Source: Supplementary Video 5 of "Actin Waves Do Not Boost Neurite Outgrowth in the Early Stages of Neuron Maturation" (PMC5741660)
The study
The authors film cultured hippocampal neurons from newborn rats (P2-P3), after 1-2 days in vitro, to study actin waves: growth cone-like, actin-rich structures, described in earlier work, that emerge at the base of a neurite and migrate along it towards the tip, where the growth cone lies. They ask what these waves do and what regulates them.

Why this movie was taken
It is part of the long-term live imaging used to compare the passage of actin waves with neurite length. No drug is described for it. The neuron expresses mCherry-LifeAct, which labels F-actin, shown in white on black; single panel, epifluorescence. The caption gives one image per minute over 8 h, but the printed clock (h:min) runs from 00:00 to 09:50, and the file repeats many frames. Scale bar 100 µm according to the caption; none is visible in the first and last frames. Text captions are overlaid at the lower left.

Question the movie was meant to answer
How does neurite length change over several hours, and how, if at all, does this relate to the presence or absence of actin waves?

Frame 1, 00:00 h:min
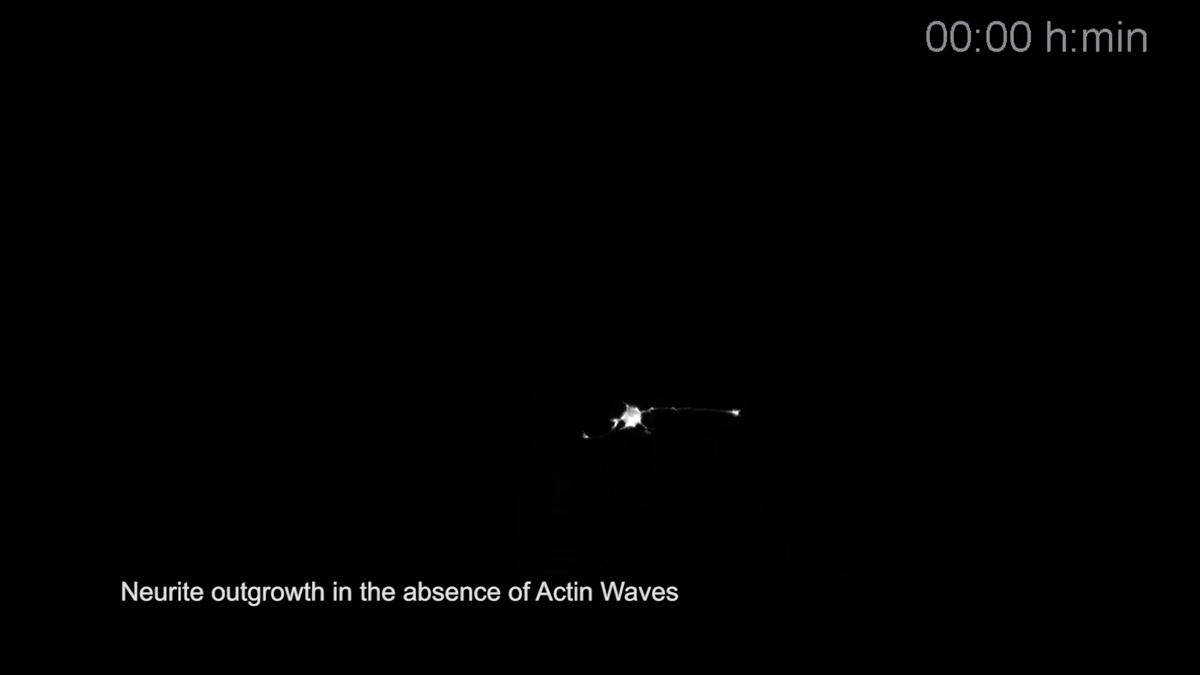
This young hippocampal neuron is building its first processes, and one neurite has already outgrown the rest, suggesting that the cell is starting to polarise, though length alone does not prove that this is the future axon. LifeAct marks F-actin, which is concentrated in the cell body and at the neurite tips. There, growth cones polymerise actin at their leading edge, pull it rearward with myosin, and grip the substrate through adhesions. The shafts are thin and dim, as expected where microtubules, unlabelled here, form the main support.

A long neurite ends in a compact, actin-rich growth cone. On the opposite side a neurite about half as long also has a bright tip, joined to the soma by a barely detectable shaft, and several short, spiky processes surround the cell body. The long shaft carries small actin patches near its base, but no growth cone-like swelling stands out midway, which agrees with the overlaid caption stating that waves are absent; a single frame cannot show whether the patches move.

In earlier work, waves carried actin and associated proteins outward and their arrival often coincided with tip extension. The movie asks whether growth cones can sustain outgrowth between waves, or whether net length depends on their passage.

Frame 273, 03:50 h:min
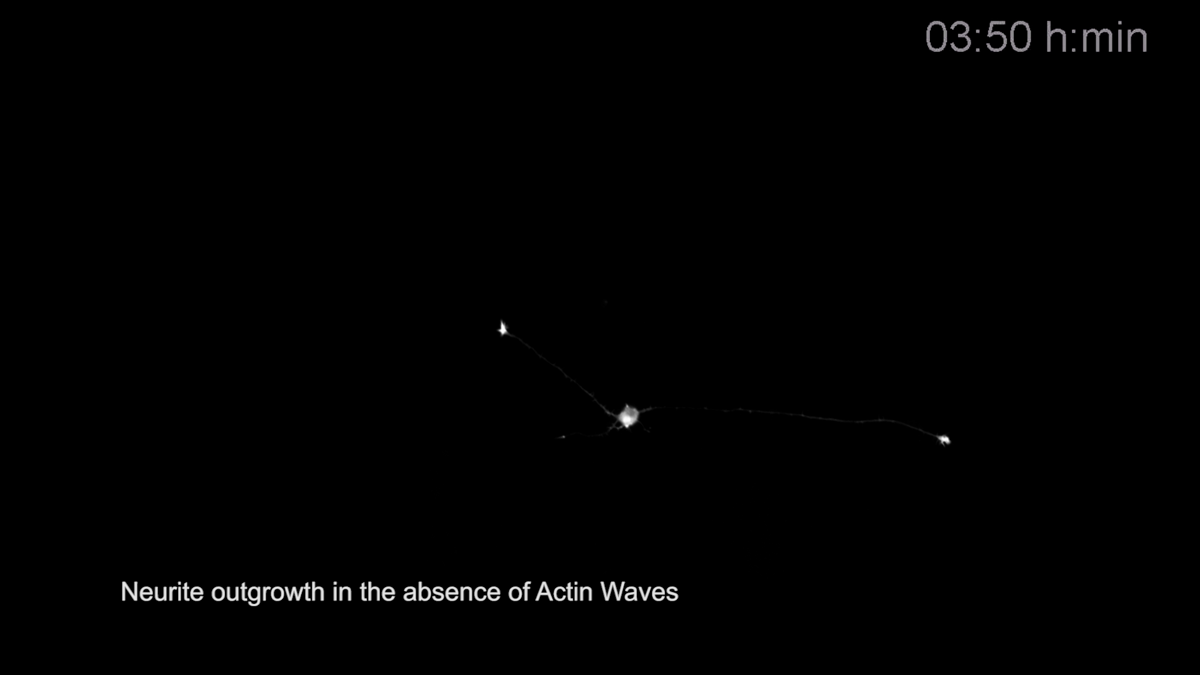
The neuron lengthens two neurites for hours without a wave reaching either tip, so growth cones can evidently sustain outgrowth alone. The longest neurite roughly triples, advancing about twice as fast in the second half. The second begins in a burst of protrusion around the soma: within 20 minutes several short processes push out splayed, F-actin-rich tips, one keeps growing until it is longer than the first was at the start, and the others recede. Probably actin polymerisation and adhesion pull the tips forward while microtubules and membrane fill the thin shafts.

Some F-actin does travel away from the soma. In the first hour, small patches creep outward along the basal third to half of the longest neurite and fade; others lie along the short neurite, where neighbouring protrusions make them hard to assign. At about 02:50 a clearer swelling leaves the soma on the short neurite, moves about a third of the way along it and vanishes by about 03:20. This is probably a small wave.

The short neurite stops growing at about 02:20 and begins to shorten, its tip dimming, while that swelling travels. In other work, neurite tips retract once a wave leaves the soma and extend when it merges with the growth cone (PMC5372798). Here it never arrives, and one coincidence cannot show cause. Axon identity remains open.

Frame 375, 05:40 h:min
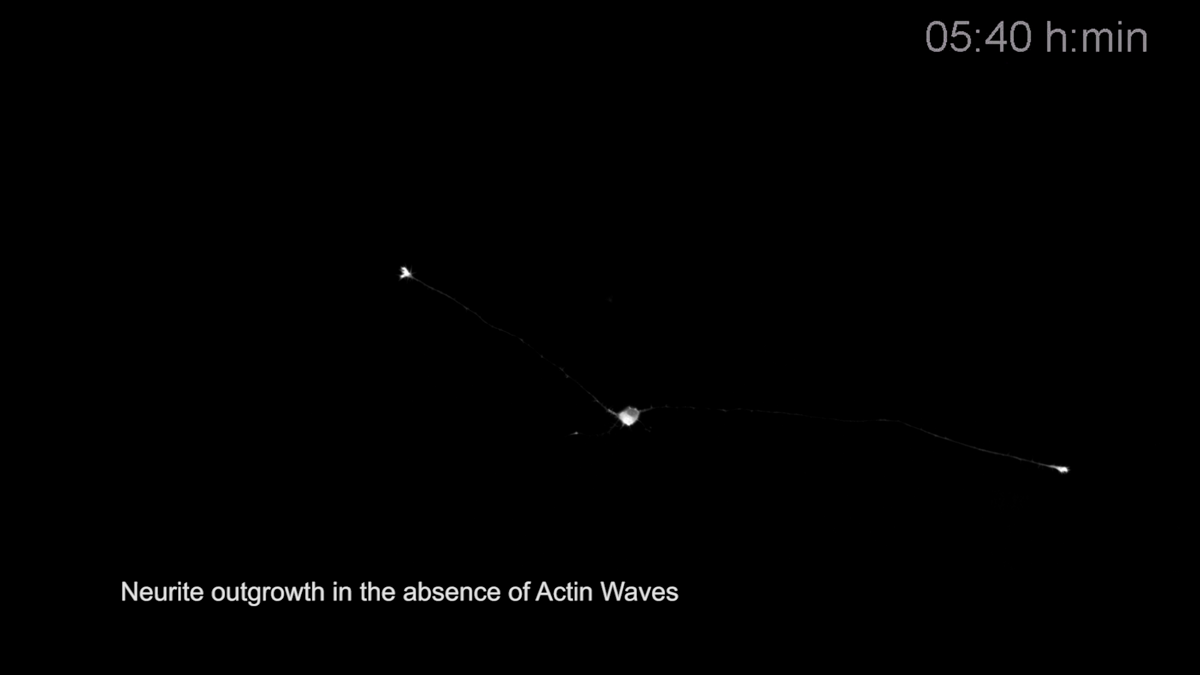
Both leading neurites keep elongating from their tips without any growth cone-like swelling travelling along either shaft, which strengthens the case that outgrowth does not require a wave. The two growth cones advance by similar distances, so the younger neurite gains about 70% in length and the longest about 40%. The longest advances slowly at first, then faster from about 04:20. The bend in its shaft stays in place while the growth cone moves on, so new length is added at or near the tip, and the older shaft is probably held by adhesion.

The younger neurite's growth cone alternates between compact and splayed forms and is forked by 05:40, as expected if actin protrusions are extended and withdrawn while it advances.

The short neurite keeps shortening, losing roughly a fifth of its length with no further swelling on its shaft, so its withdrawal continues long after the small wave there has gone. Competition for limited material, or contractility outweighing weak adhesion and assembly at its dim tip, could explain this; LifeAct alone cannot separate them.

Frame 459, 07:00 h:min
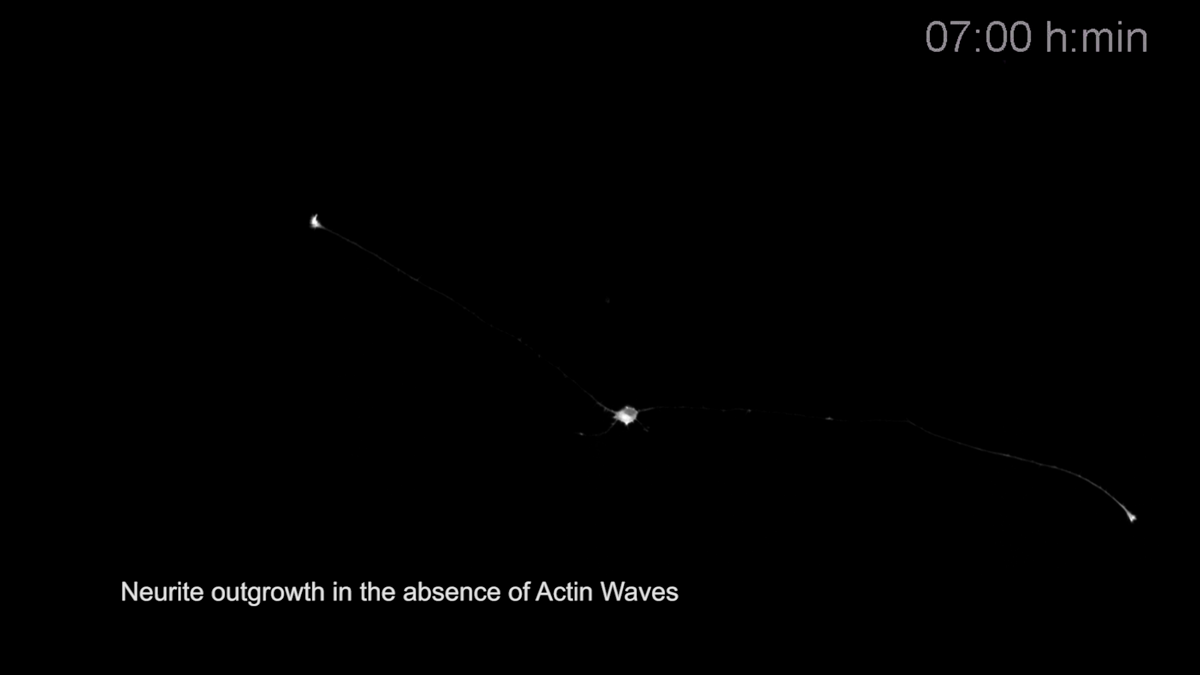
The two growth cones keep driving outgrowth, but the younger neurite is catching up. It gains nearly 40% in length at a steady pace, against a little under 20% for the longest, and now measures about 70% of it. This leaves axon identity open.

No growth cone-like swelling travels along either shaft. Tiny actin spots on the longest shaft are far smaller than a wave, and the brightest keep their positions, so this still looks like growth powered by the tip itself. The younger growth cone repeatedly splays, extends a spike and compacts without pausing, consistent with rapid actin turnover. Its older shaft keeps essentially the same course, as expected if new length is added distally.

The longest neurite's growth cone gradually turns, leaving a curved, brighter distal shaft, and its advance slows near the end. Uneven adhesion or actin assembly across the cone could steer it; the cause is not visible. The short neurite's dim tip goes on creeping back toward the soma, losing about another tenth of its length, so its retraction slows a little but does not stop.

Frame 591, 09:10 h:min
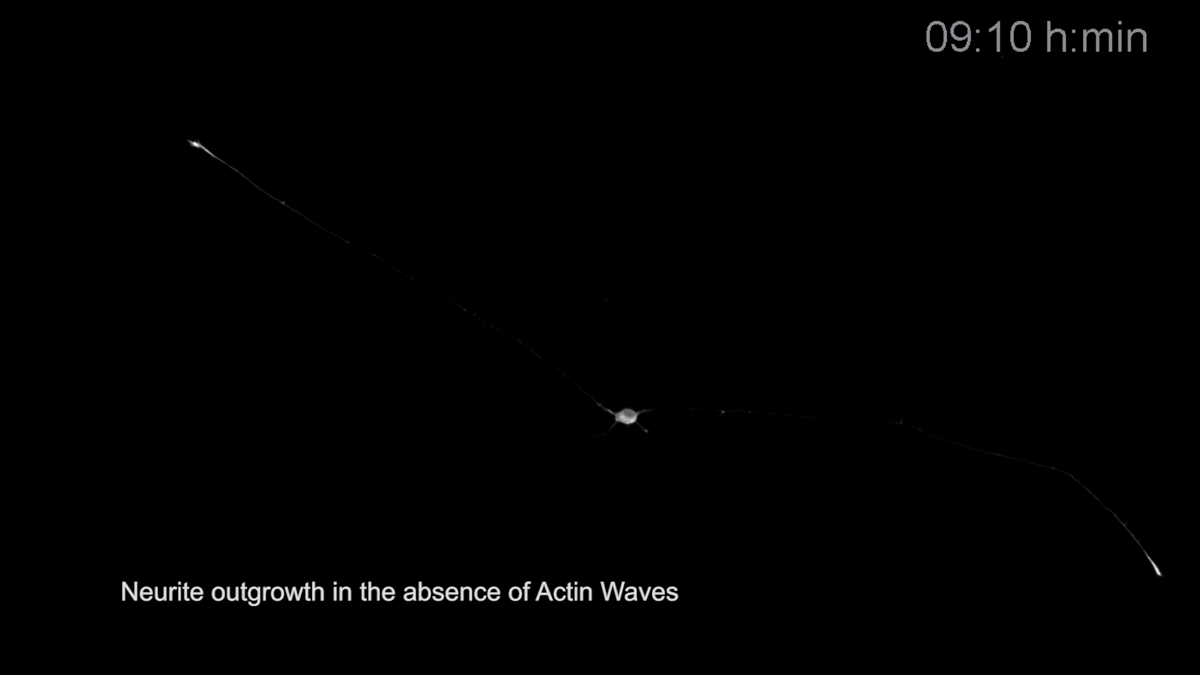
An actin wave runs along the base of the longest neurite. From about 08:00, F-actin there gathers into a bright, spiked swelling like a small growth cone, travels outward for about 50 minutes over roughly 15% of the neurite, then dims and merges with a stationary spot by about 09:00. It moves about four times as fast as the growth cone ahead but dies far behind it. In other hippocampal neurons, waves likewise mix lamellipodia and filopodia and resemble growth cones (PMC4805541).

The wave did not start this neurite's slowdown. The cone's pace had already halved in the hour before the wave appeared and is little lower while it travels. Overall the longest neurite gains about 10%, against about 40% for the younger one, which slows only slightly, reaches close to 90% of its length and finally narrows its cone above a brighter distal shaft. Short-lived, sometimes spiked F-actin patches flicker near the younger neurite's base without travelling far. Length says even less about axon identity.

The longest neurite's distal shaft has shifted toward the inside of its curve and bends more sharply, so the cone, or contractility in the shaft, is probably pulling it taut against an attachment. The short neurite's tip fades almost completely, so its withdrawal probably continues.

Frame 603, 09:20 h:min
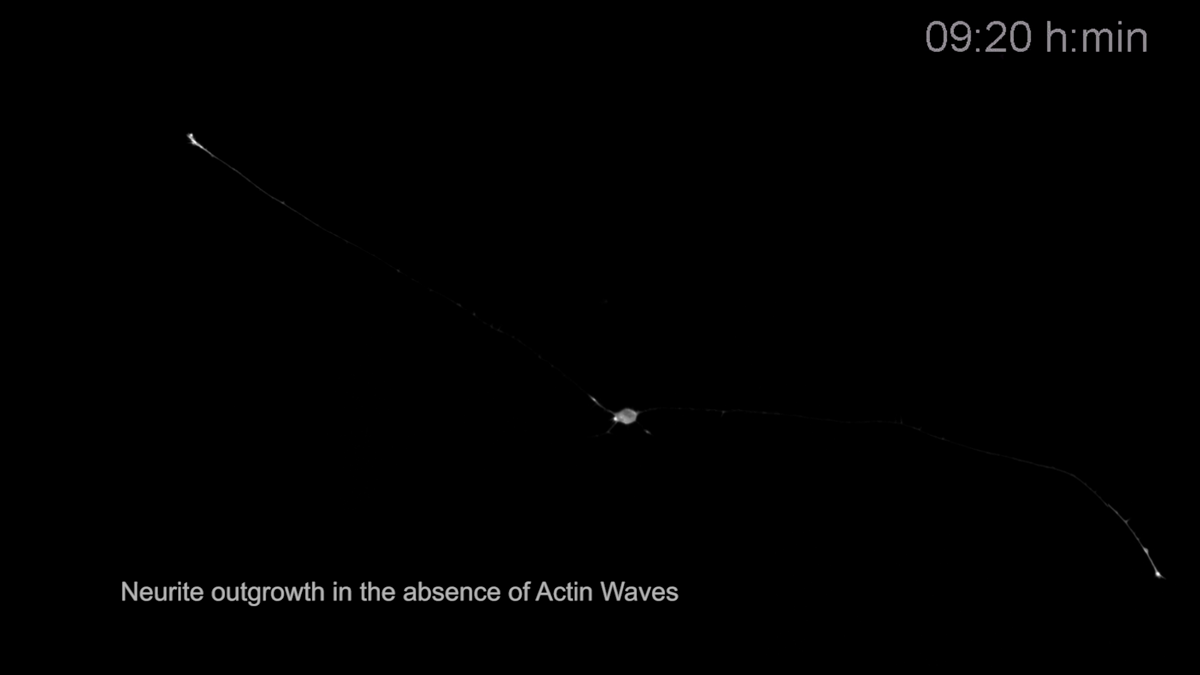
The younger neurite's growth cone keeps inching forward, adding about 1% in ten minutes, while the longest neurite's tip pauses. The younger cone repeatedly reshapes and ends slightly bent and splayed, so its actin is still turning over. In the stalled cone the F-actin streak splits: a small tip stays in place while a bright clump separates from it and slides back along the shaft toward the soma. Rearward actin flow continuing while adhesion or assembly at the tip weakens would produce this, though LifeAct does not report adhesion.

At the base of the younger neurite, F-actin condenses into a brighter patch that briefly bears fine side spikes and shifts outward from the soma. It is brighter and more persistent than the flickers seen there before, so a wave may be starting, but it has moved too little to exclude a transient protrusion. It is too far from the tip to account for growth so far.

The spot near the base of the longest neurite, where the wave faded, dims without moving, so that wave has died out rather than paused.

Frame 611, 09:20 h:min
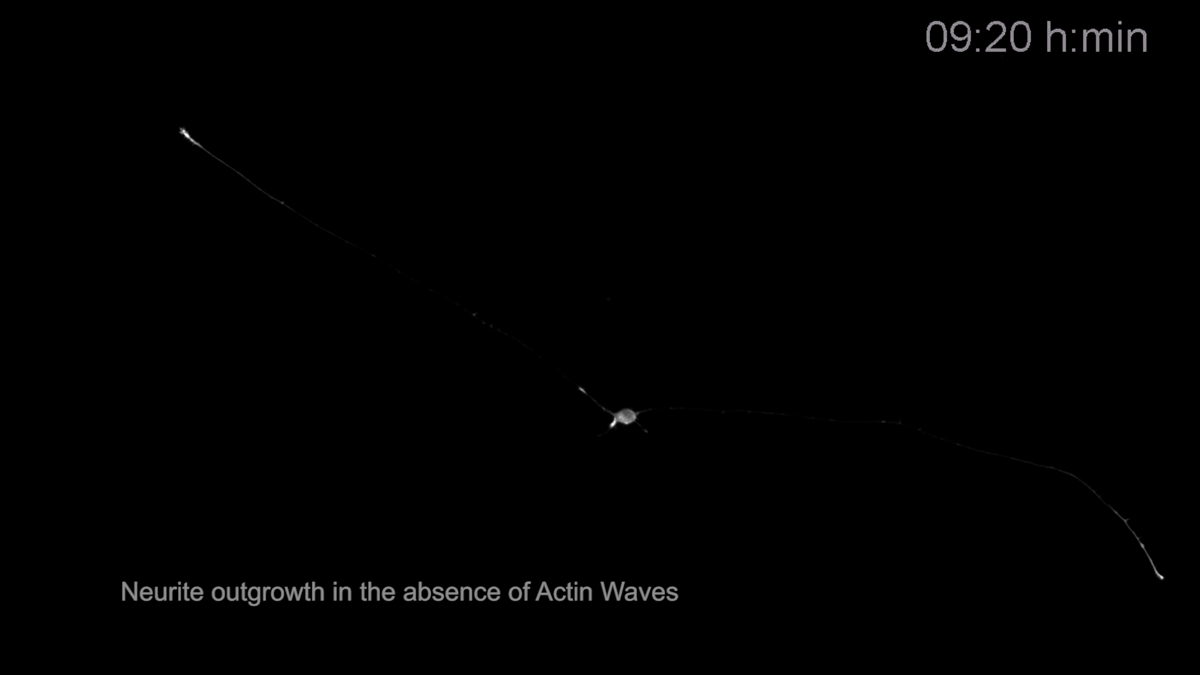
The younger neurite now appears to be launching an actin wave. The F-actin patch at its base moves steadily outward, bears small side spikes for a time, and becomes compact while staying bright as it separates from the soma. Steady movement along the shaft makes a stationary patch or a brief local protrusion less likely. It probably travels by assembling actin at its front and disassembling it behind, but LifeAct cannot distinguish this from transport of existing filaments.

Far ahead, this neurite's growth cone advances by about another 2%, so the tip is still growing before the patch could reach it. The patch moves nearly twice as fast as the cone and has almost the whole shaft left to cover.

F-actin also brightens where the short, retracting third neurite leaves the soma, and lengthens outward along it while the dim remnant of that neurite is still visible beyond. It is therefore entering an existing shaft, which favours a second wave, although a local protrusion from the soma is possible. The longest neurite barely advances; its distal F-actin draws out into a thin streak again, with the clump left behind on the shaft.

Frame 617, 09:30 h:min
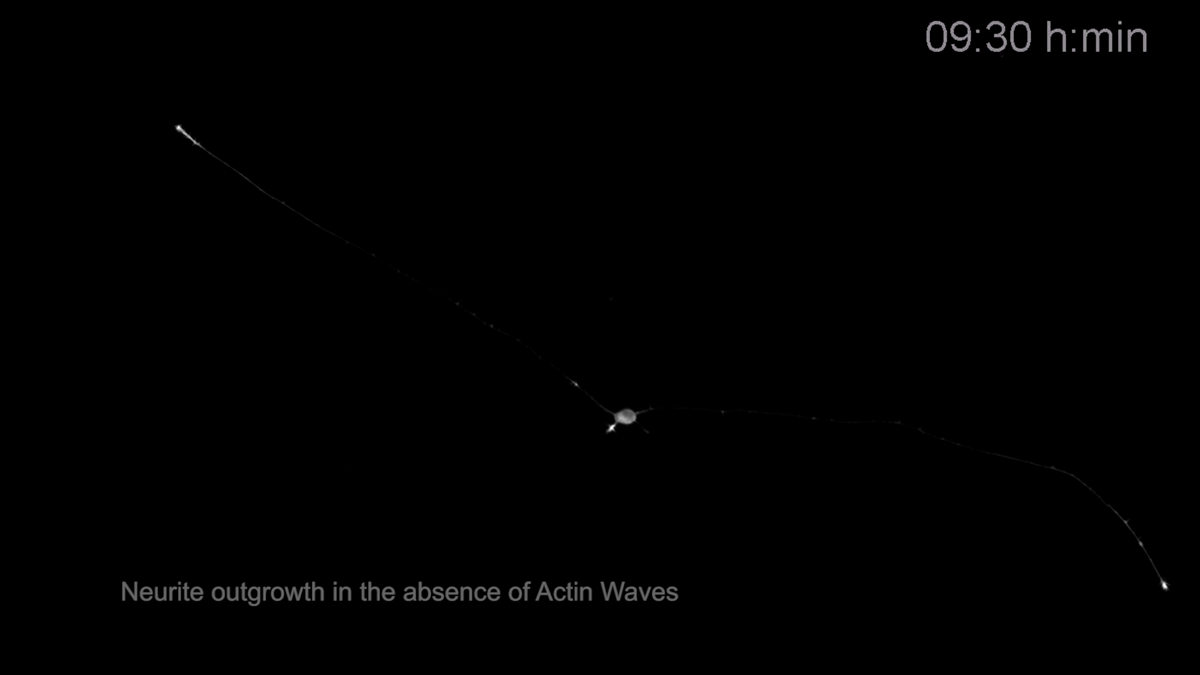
The longest neurite's growth cone restarts without help from a wave. F-actin first reconcentrates from a thin streak into a bright, compact tip, and the cone then advances by nearly 2%, against about 1% for its rival. This order suggests that local actin assembly, and probably renewed adhesion, restored traction. No wave is travelling along this shaft now and the earlier one died close to the soma, so the stall was only a pause. The younger neurite's cone narrows from a splayed form.

The F-actin patch near the younger neurite's base keeps moving outward and puts out small spikes, which supports a travelling wave, but it dims by the end. It may be losing filaments and could die out before reaching the tip.

The stronger wave candidate is on the third neurite: F-actin there moves off the soma and becomes bright and spiky, like a small growth cone. The faint remnant beyond it disappears from view, so the swelling now sits at the visible end of the neurite. It came out along an existing shaft, which favours a wave, but from here on it may act simply as the neurite's new tip.

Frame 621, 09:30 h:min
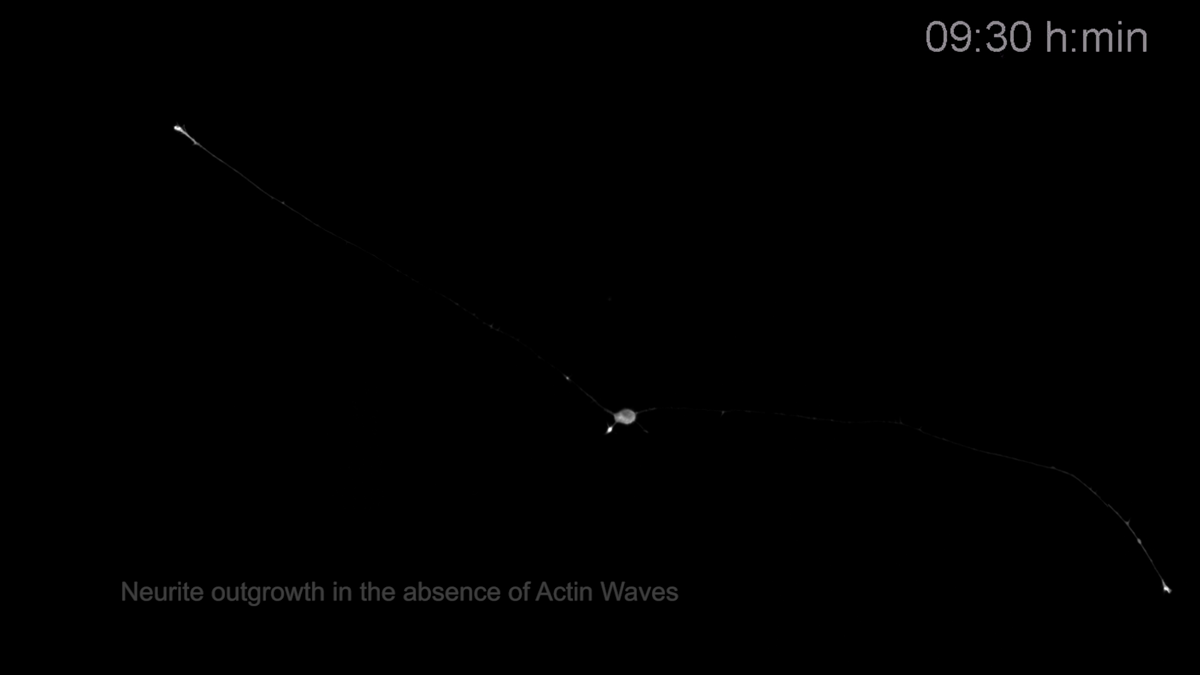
The F-actin patch on the younger neurite keeps travelling outward, at roughly three to four times the speed of the growth cone ahead. This persistent, directed movement strengthens the case for a small wave. It stays small and rather dim, with little growth cone-like form, and has covered only about an eighth of the shaft, so it has not recovered from its earlier dimming and could still die out. Either actin turnover or transport of filaments would explain its movement.

Both growth cones advance by less than 1%, the longest neurite's slightly more. Its cone broadens a little, while the younger cone thickens and bends at its tip, so local actin remodelling continues with no wave near either tip.

The bright F-actin on the third neurite edges farther from the soma but loses its spikes and becomes compact. Its outward shift fits a wave, but with no shaft visible beyond it, it may now be working as the tip of a shortened neurite.

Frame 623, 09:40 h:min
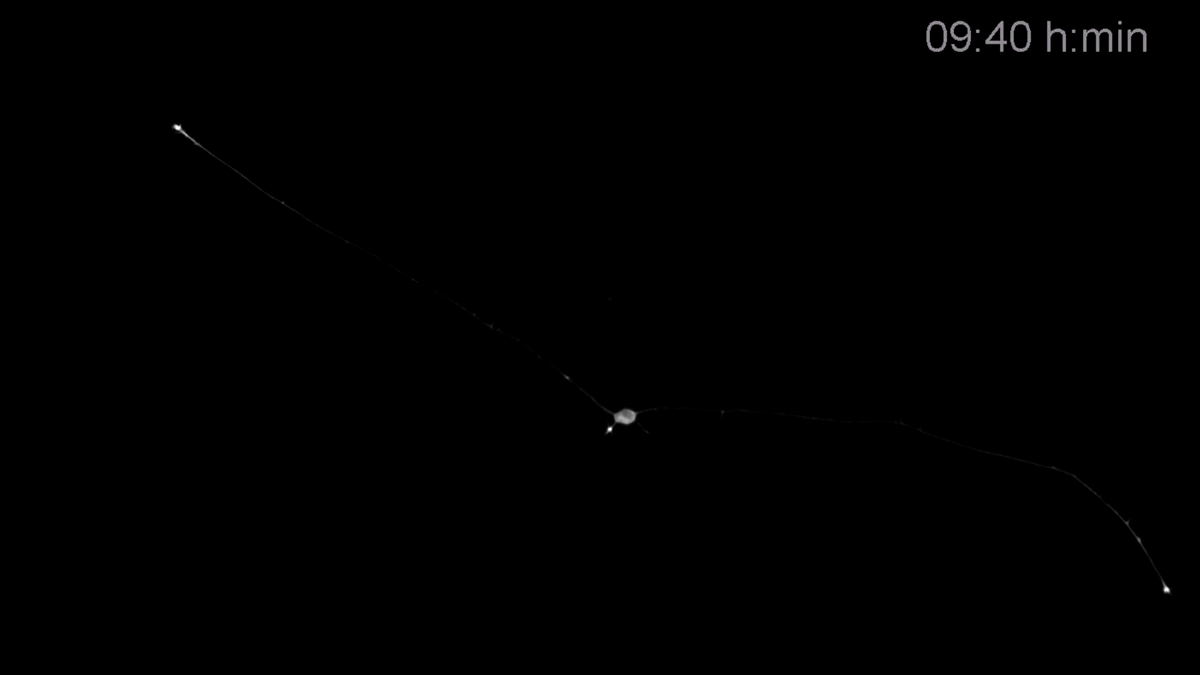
The neuron is essentially unchanged over this short step. Both growth cones advance by well under 1% of neurite length, too little to say which is faster, and they keep their compact F-actin, so the tip machinery is still in place with no wave close to either.

The F-actin patch on the younger neurite shows no clear outward shift and remains small and dim. That need not mean it has stopped, because the step may be too brief, but it adds no support for a travelling wave. Farther along the same shaft, faint F-actin spots keep their positions, probably marking stationary actin patches or tiny lateral protrusions, and they indicate that the mid-shaft is not sliding outward as a whole. This fits length being added distally.

The F-actin on the third neurite also stays where it was, still close to the soma, so it may be a wave that has stopped or that neurite's new tip. The authors' caption stating that waves are absent has now been removed, but no new growth cone-like swelling accompanies this.

